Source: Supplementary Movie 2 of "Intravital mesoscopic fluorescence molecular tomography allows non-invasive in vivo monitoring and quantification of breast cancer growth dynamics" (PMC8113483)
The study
The authors build a fluorescence tomography system to image fluorescently labelled mammary tumour cells through the intact skin of living mice. Breathing can move the tissue during imaging, so they made a non-surgical window (NIVOW): a metal ring, 22 mm inner diameter, sealed with a coverslip, placed on the skin and held to it by vacuum; its housing is fixed to the optical table.

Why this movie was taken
It is a test of the window. It shows cross-sections of mouse abdomen skin taken by optical coherence tomography (OCT) with the NIVOW applied; a companion movie shows skin without it. There is one greyscale panel and no fluorescent marker; brightness is the OCT signal. Depth should run vertically (z) and lateral position horizontally (x). The recording covers about 9.4 s; the printed clock, presumably in seconds, starts at 0. The yellow L-shaped scale bar is given as 100 µm; its arms differ in length on screen, so the two axes may be scaled differently. Strain and anaesthesia for this recording are not stated.

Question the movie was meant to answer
How much, and in which directions, do the skin and the tissue beneath it move over time with the window in place?

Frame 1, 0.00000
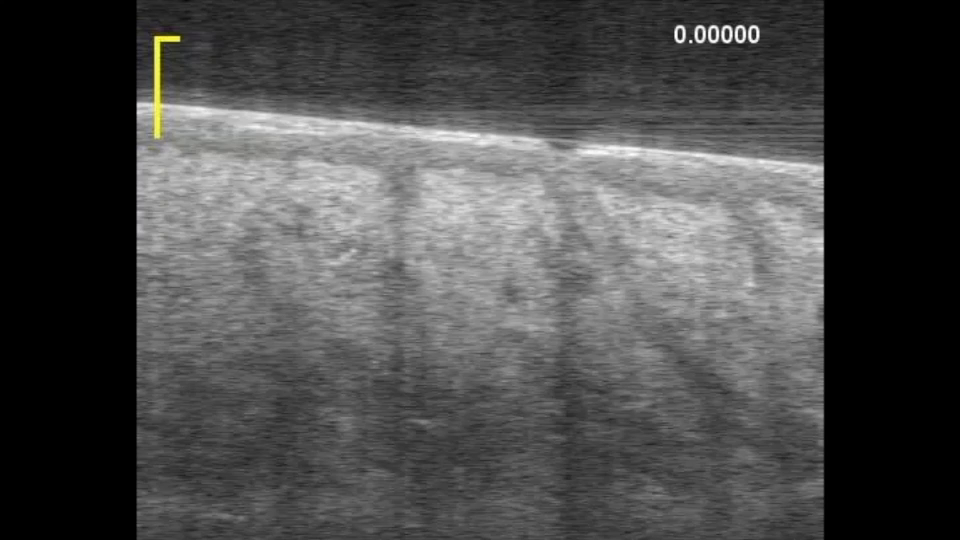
The system is living mouse abdominal skin: a thin epidermis over a collagen-rich dermis pierced by hair follicles, with fat, a thin sheet of skin muscle and the abdominal wall beneath. In a breathing mouse, each contraction of the diaphragm pushes the viscera and abdominal wall outward, and the loosely attached skin rides along. Vacuum now holds this skin to a ring fixed to the table, so the experiment asks whether breathing still moves the tissue, in depth or sideways, and whether deeper layers slide beneath a held surface.

The skin surface lies straight and nearly flat, as expected if it rests against the coverslip; its slope is probably exaggerated by unequal axis scaling. Beneath this bright boundary, a duller band probably includes the epidermis, though it looks thick for mouse epidermis alone and may take in superficial dermis. The brighter, grainy zone below is probably dermis, where collagen scatters light strongly, and its signal fades with depth as light is lost. Dark columns cross it, one under a small break in the surface, probably follicles or shadows cast by hairs. These columns and a few bright deep streaks can serve as landmarks. A single frame cannot show motion or breathing phase.

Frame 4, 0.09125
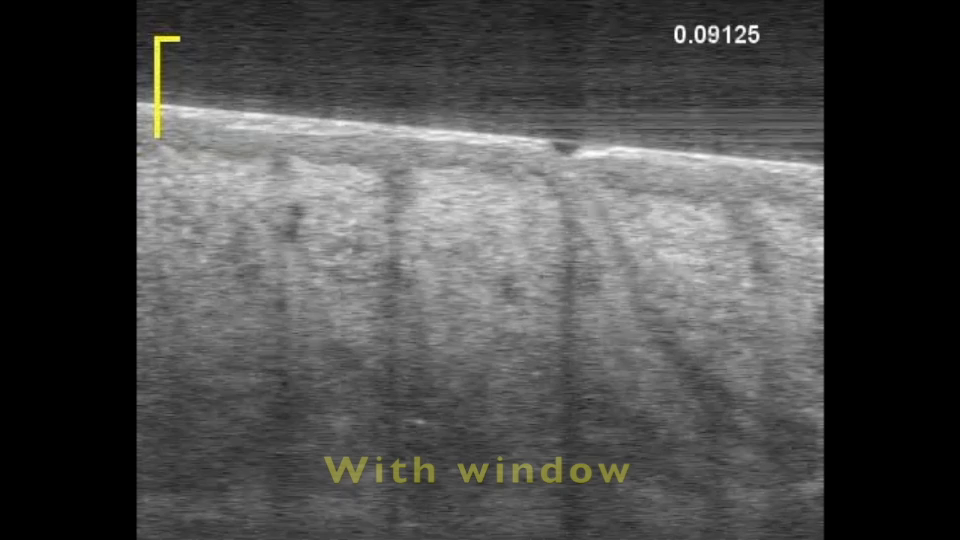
Over this first tenth of a second, the skin barely moves in depth: its surface stays level to within about half a micrometre, so no breath-like lift occurs. The section through it, however, probably shifts slightly out of plane. The break in the surface opens into a clear notch within about 0.02 s and stays open, while an oblique dark band now runs from near the notch into the deeper dermis. Its lower part was already visible, so the section has probably caught more of one tilted hair follicle, perhaps with its opening. At the same 0.02 s the column under intact surface darkens briefly through the dermis, then fades back by about 0.05 s. The column under the notch curves at its upper end, where a pure shadow would run straight down, so it is probably follicle above and shadow below.

A real pore opening that fast seems unlikely. Slight tissue movement across the section could explain these changes together, as could scanner settling at the start.

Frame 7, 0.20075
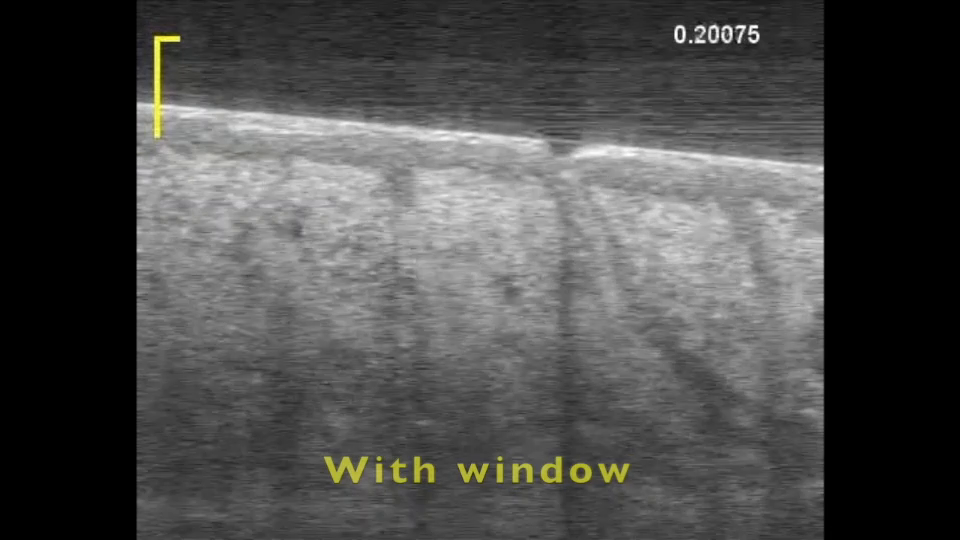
The held skin stays almost still within the section over this further 0.11 s. The surface keeps its height and slope, and a small dark spot in mid-dermis and the deep bright streak stay level with each other and with the surface. Neither a lift of the whole skin nor sliding of the visible deeper tissue beneath it can be seen.

What does change is which part of the skin is in view. The notch now has a rounded lip and dips like a small funnel, and the deeper part of the oblique band stands out more clearly, which strengthens the reading of a tilted hair follicle and its opening. Meanwhile the dark column on the other side of the notch from the band weakens and the deep streak dims. Different structures gaining and losing contrast without changing position suggests slight continuing drift across the section, though speckle fluctuation could account for some of it. Whether breathing or the scanner drives this is still open; a drift that reverses with each breath would point to breathing.

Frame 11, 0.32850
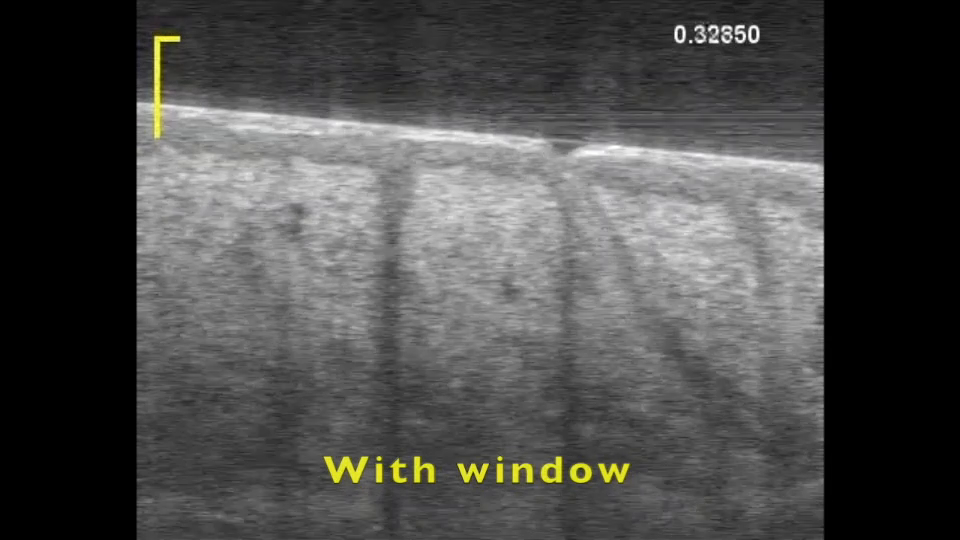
The held skin still shows no clear lift or fall: its surface keeps its height and slope, and the mid-dermal spot stays at nearly the same depth. Sideways, the notch and the column beneath it step toward the oblique follicle within about 0.02 s, then ease back by 0.33 s. This is a few tens of micrometres at most, if the short scale arm is horizontal. The mid-dermal spot moves less, so this is not clean sliding of the whole skin; scan jitter or slight movement across tilted structures could explain it.

The column that had weakened now darkens steadily, from below an intact surface into deep tissue, so a hair shaft or follicle within the skin probably shadows the dermis there. Its return hints at reversed drift, but the notch persists, so the original section has not been restored. A faint line bridging the notch is probably the coverslip, supporting a real dip in skin pressed against glass. Breathing remains unproven.

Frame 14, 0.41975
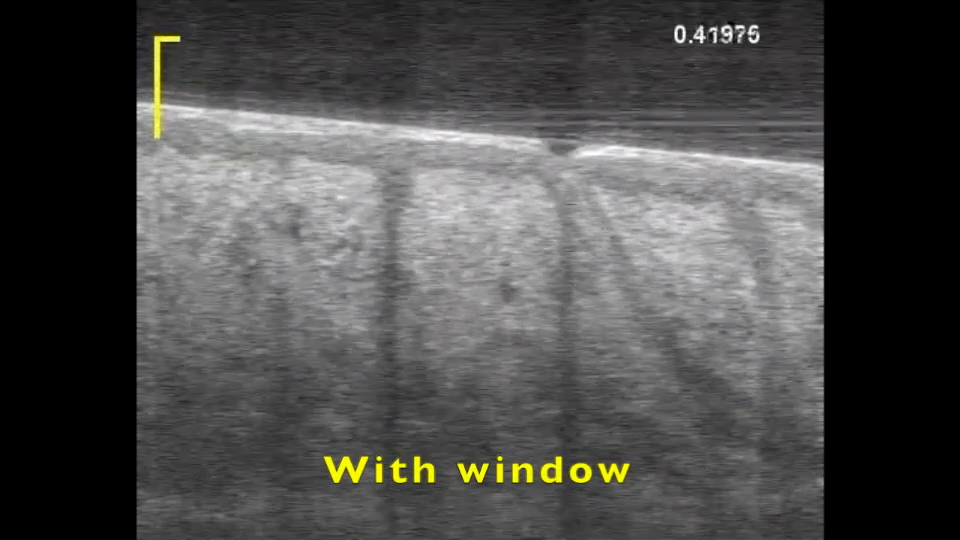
The vacuum-held skin still shows no rise or fall over this 0.09 s: its surface keeps its height and slope, and the mid-dermal spot keeps its depth to within about a micrometre, so there is no sign that the dermis is being compressed. Sideways, the notch and spot move by about 10 µm.

Contrast changes a little. The notch widens and darkens slightly, the deep streak fades by about 0.40 s, and the column under intact surface narrows and loses some of its contrast, although it remains much darker than at 0.20 s. The section has therefore shifted at most slightly, and speckle contributes.

The curved upper end of the column under the notch stays clear, which supports reading that part as follicle wall with shadow below. At 0.42 s, a full breath may not yet have passed, so stability through the breathing cycle remains unproven.

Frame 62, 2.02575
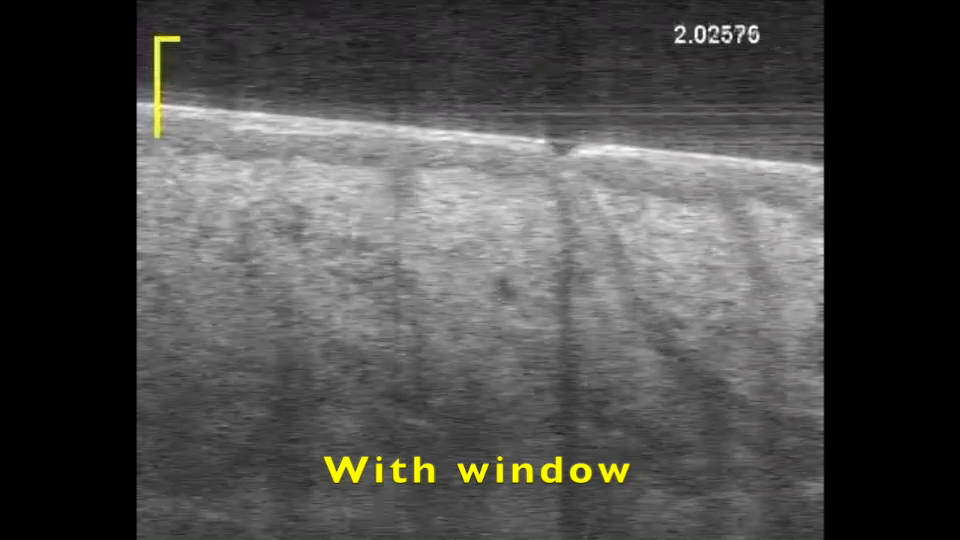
Over this 1.6 s the vacuum-held skin twice rises and falls by only about 0.6 µm, at 0.77 and 1.90 s, each time for roughly 0.1–0.15 s. The surface and the dermis beneath it lift together by the same amount, so the layers neither compress nor slip. Two brief lifts about 1.1 s apart fit breaths: in the companion recording without the window the skin jerks upward about once every 1.1 s, by more than 100 µm. Without a breathing trace this remains an inference, but a strong one. Between lifts the surface, notch and spot return to their former positions.

The column under intact surface follows a faster rhythm, dark near 0.9, 1.34 and 1.77 s and weak near 1.04, 1.47 and 1.9 s, roughly every 0.44 s. It often leaves a short upper part, which may be follicle with shadow below. Regular reversals argue against steady drift and are too quick for these breaths. They also seem too slow for the heartbeat: other anaesthetised mice average about 310–540 beats per minute [PMC13104790]. Scan jitter or another small movement across the section could cause them.

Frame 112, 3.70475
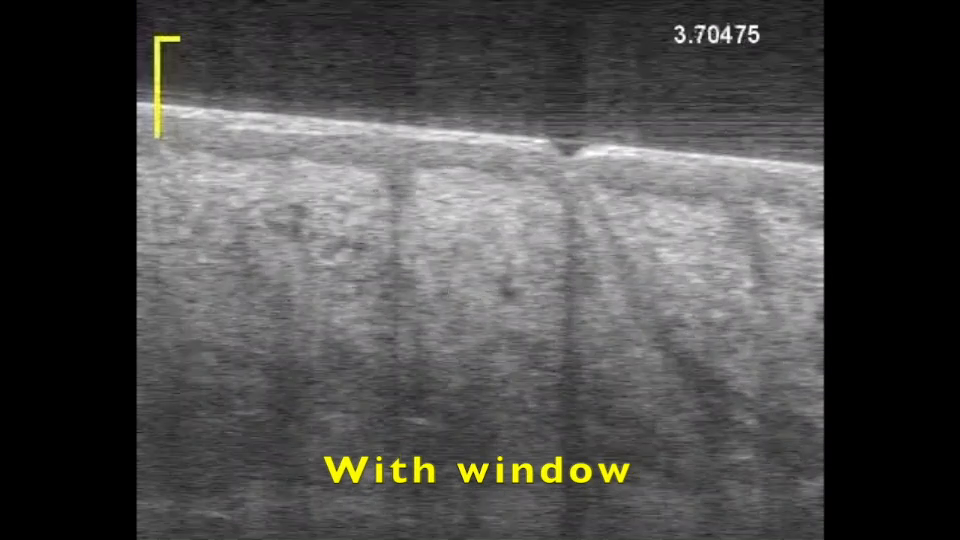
The vacuum-held skin rises once more in this 1.7 s, at about 2.94 s, by roughly half a micrometre, with surface and dermis moving together and settling again within about 0.15 s. It comes about 1.04 s after the previous lift, so it is probably the next breath, again almost fully restrained. No lasting lift, compression or slip between layers follows.

Compared with 2.03 s, the notch lies about 20 µm to one side but the mid-dermal spot only about 8 µm, if the short scale arm is horizontal. Unequal shifts fit a slightly different cut through tilted structures better than a displacement of the whole skin or dermis sliding beneath a fixed surface.

The column under intact surface keeps its rhythm, darkening near 2.18, 2.61, 3.05 and 3.5 s. At 3.47 s it strengthens over roughly 0.1 s and fades over about 0.1–0.2 s with no lift of the skin, so these cycles are not breaths. The abdominal wall is not clearly resolved, so it may still move below the visible dermis.

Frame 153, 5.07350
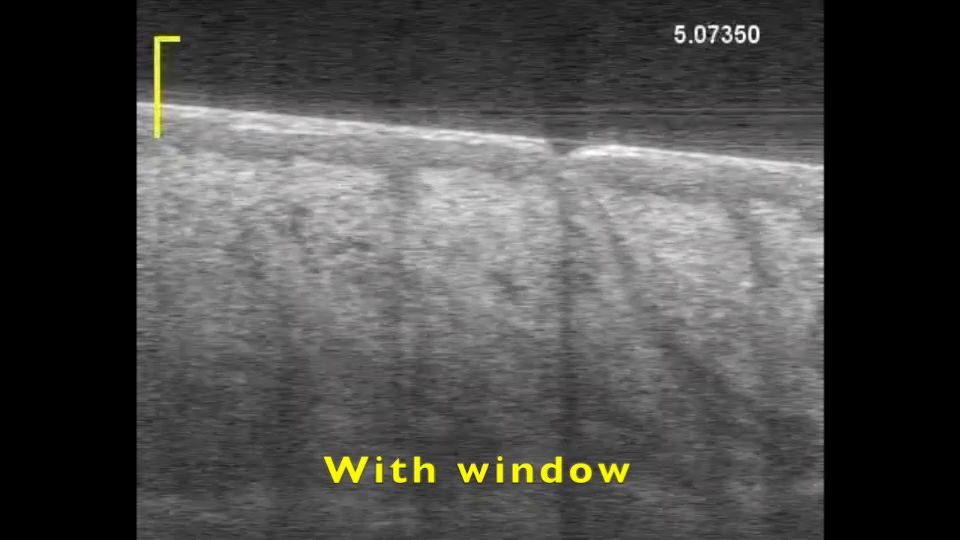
The vacuum-held skin lifts twice in this 1.4 s, at 3.98 and 4.95 s, by about 0.6–0.7 µm at the surface and through the visible dermis alike. The nearly regular spacing, now about 1 s, strengthens the reading that each breath still reaches the held skin as a tiny movement of all visible layers together. Between lifts the surface returns to its height, with no net compression or slip. The notch and mid-dermal spot wander sideways by only tens of micrometres at most, if the short scale arm is horizontal.

The column under intact surface darkens near 3.95, 4.38 and 4.82 s, staying strong to about 4.95 s before largely fading by 5.07 s. Two of these dark phases overlap the lifts and one falls between them, so the column does not simply follow breathing. Repeated return makes brief, reversible movement across the section, or scan jitter, more likely than steady drift.

The oblique follicle is now traceable upward to beneath one lip of the notch, while the curved column approaches from the other side. The notch may belong to either, or to both.

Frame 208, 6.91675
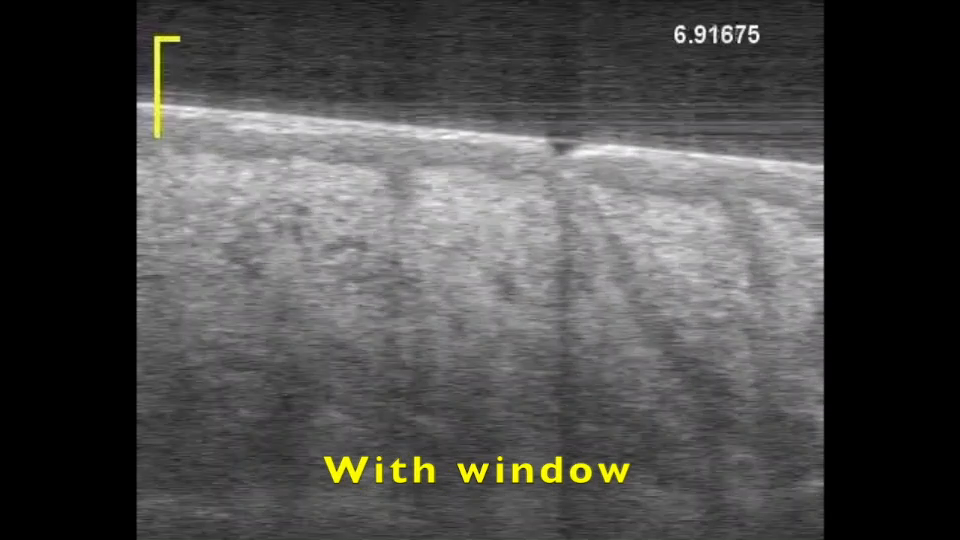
The vacuum-held skin lifts at 5.91 s by about 0.6 µm and at 6.90 s by about 0.9 µm, the second still settling as this interval ends. Surface and dermis again move together, about 1 s apart, so breathing probably reaches the tissue only as this slight shared rise, with no net compression or slip between visible layers. Sideways wander remains a few tens of micrometres at most, if the short scale arm is horizontal.

The column under intact surface darkens near 5.3, 5.8, 6.26 and 6.66 s, about twice per breath. The last dark phase is broken by a marked drop lasting about 0.03 s near 6.53 s, and the column has faded to a short upper part by 6.9 s. At both lifts it is fading or faint, unlike the previous pair, so its cycle runs independently of breathing. Small reversible movement across the section still fits, as does scan jitter; a heartbeat would probably be faster.

The curved column and the oblique follicle both rise to the tissue just beneath the notch, so which one opens there stays undecided; the oblique follicle is fainter at depth now.

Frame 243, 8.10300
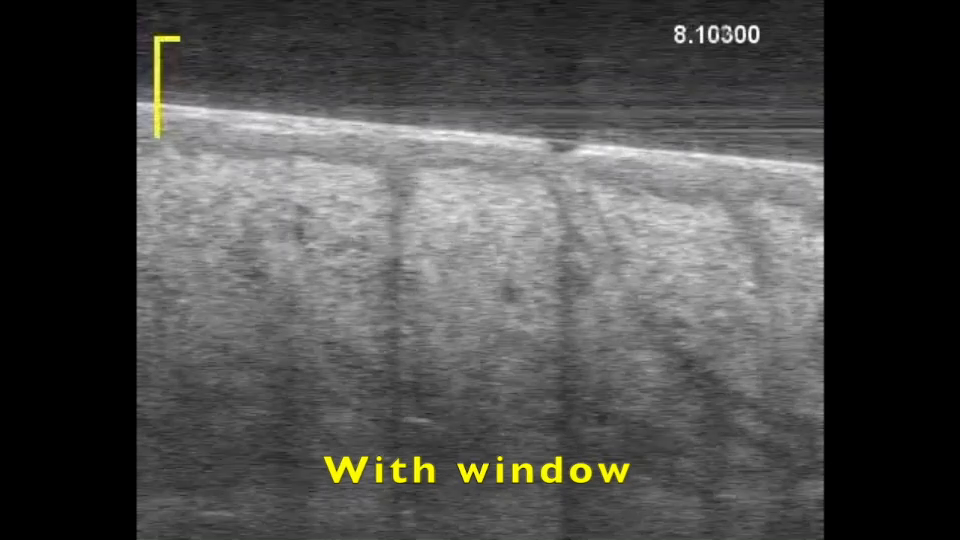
The vacuum-held skin lifts once after its earlier rise has settled, at 7.83 s, by about 0.5 µm, with surface and dermis moving together. The gap of about 0.93 s fits another breath, and the surface then returns to its height with no net compression or slip between visible layers. The notch and mid-dermal spot lie within about 10 µm of their positions 1.2 s earlier.

The column under intact surface is strong at about 7.1 and 7.53 s, nearly lost by 7.83 s and strong again by 7.93–7.97 s, continuing its cycle of about 0.44 s. At 7.83 s the dermal texture and follicles closely resemble those at 6.92 s, so nearly the same slice seems to return, which makes random speckle a weaker explanation for the larger contrast changes. Both moments fall within a lift, so a breath might also nudge the tissue slightly across the section, but the faster column cycle needs another cause, such as scan jitter or an unidentified tissue movement.

At 8.10 s the notch is shallower and the deep streak has reappeared, probably because the section cuts a different part of the follicle opening, without closure of the pore.

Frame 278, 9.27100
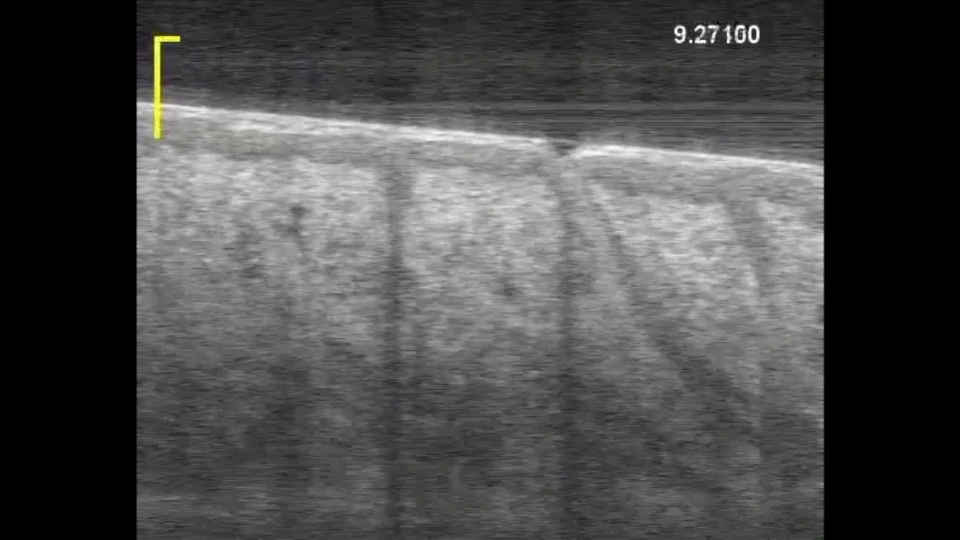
The vacuum-held skin lifts once more, at about 8.72 s, by roughly 0.6 µm through surface and dermis together, and ends the recording at the height and slope with which it began. This is the ninth such lift. Their spacing shortens gradually from about 1.1 to 0.9 s, as a breathing rate might, and none leaves net compression or slip between visible layers. In the companion recording without the window, nine jerks at similar spacing each raise the skin about 120–150 µm, and the section blurs and changes. The held skin therefore moves about 200 times less in depth.

Small reversible changes across the section continue. The column under intact surface is strong at 8.83–8.97 s, nearly lost at depth by 9.11 s, and restored by 9.20–9.27 s, with no lift at the time. The deep streak brightens at 9.03 s as this shadow lifts, but is faint at 9.11 s when the shadow is weakest, so shadowing alone cannot explain it.

The notch is deep again, and the oblique follicle now runs continuously from near its rim into deep dermis, so it remains a good candidate for the opening.

Residual motion is mostly lateral or out of plane, and how much of it is tissue rather than scanner is unknown. Abdominal wall movement remains unresolved.

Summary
Abdominal skin is loosely attached, so the breathing abdominal wall beneath can push and drag it. Here vacuum holds the skin to a fixed ring, and its surface probably rests on the coverslip. The skin still lifts nine times, at 0.77, 1.90, 2.94, 3.98, 4.95, 5.91, 6.90, 7.83 and 8.72 s, but by only about 0.5–0.9 µm and for roughly 0.1–0.15 s. Surface and visible dermis rise together by the same amount and return, so the layers neither compress nor slip. The spacing, about 1 s, matches the jerks of unheld skin in the companion recording, so these are probably breaths.

A faster change runs alongside. A shadowing column, probably a hair or follicle, darkens and fades about every 0.44 s, a notch that is probably a follicle opening changes shape, and similar dermal texture returns at the same interval. This rhythm keeps no fixed timing to the lifts, so breathing does not drive it directly. It probably reflects small reversible shifts of the section, by tissue or by the scanner.

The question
With the window, the probable breathing movement in depth is under 1 µm through the visible skin. Without it, the companion recording shows nine jerks 1.0–1.2 s apart, each raising the skin about 120–150 µm and bringing a blurred, different section into view. The window therefore cuts movement in depth about 200-fold, assuming the two recordings are otherwise comparable. Sideways, if the short scale arm is horizontal, the dermal pattern wanders about ±10 µm and the notch about ±20 µm. Different parts of the field do not shift together, so much of this is probably change of section rather than sliding of the skin. Out-of-plane movement is likely but unmeasured. Compare the level surface at 0.77 or 6.90 s with the lifted skin of the companion at 2.57 s. The abdominal wall is unresolved, no breathing trace was recorded, and the kymograph adds little because its line crosses the caption in dim deep tissue.

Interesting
1. The 0.44 s rhythm is unexplained. It is slower than the heartbeat of anaesthetised mice in other work, averaging about 310–540 per minute [PMC13104790]. Unheld skin, between jerks, shows no clear return at 0.44 s but a weaker one near 0.6 s, so neither a fixed scanner period nor a tissue movement is settled. A dark spot in the upper dermis tends to be clearer when the column is strong (0.33, 9.27 s) than when it is weak (2.03, 6.92 s), a modest link. Rapid volumetric OCT with ECG and breathing traces, plus a phantom under the same window, would separate tissue from scanner.

2. The nine lifts move all visible layers equally. Skin and coverslip may therefore rise together, with the ring flexing slightly, rather than tissue being squeezed against fixed glass; unsure. Tracking a mark on the coverslip would decide.

3. The oblique follicle probably lies at a low angle, about 20° to the surface if the short arm is lateral and both arms are 100 µm, because depth is stretched on screen. Known mouse follicles are aligned in a nearly parallel array [PMC4587951], but vacuum could flatten them further; low confidence. Three-dimensional OCT before and during suction would test this. The small dermal spots could be vessels or follicles cut across; OCT angiography at several vacuum levels would show flow and whether suction alters perfusion.

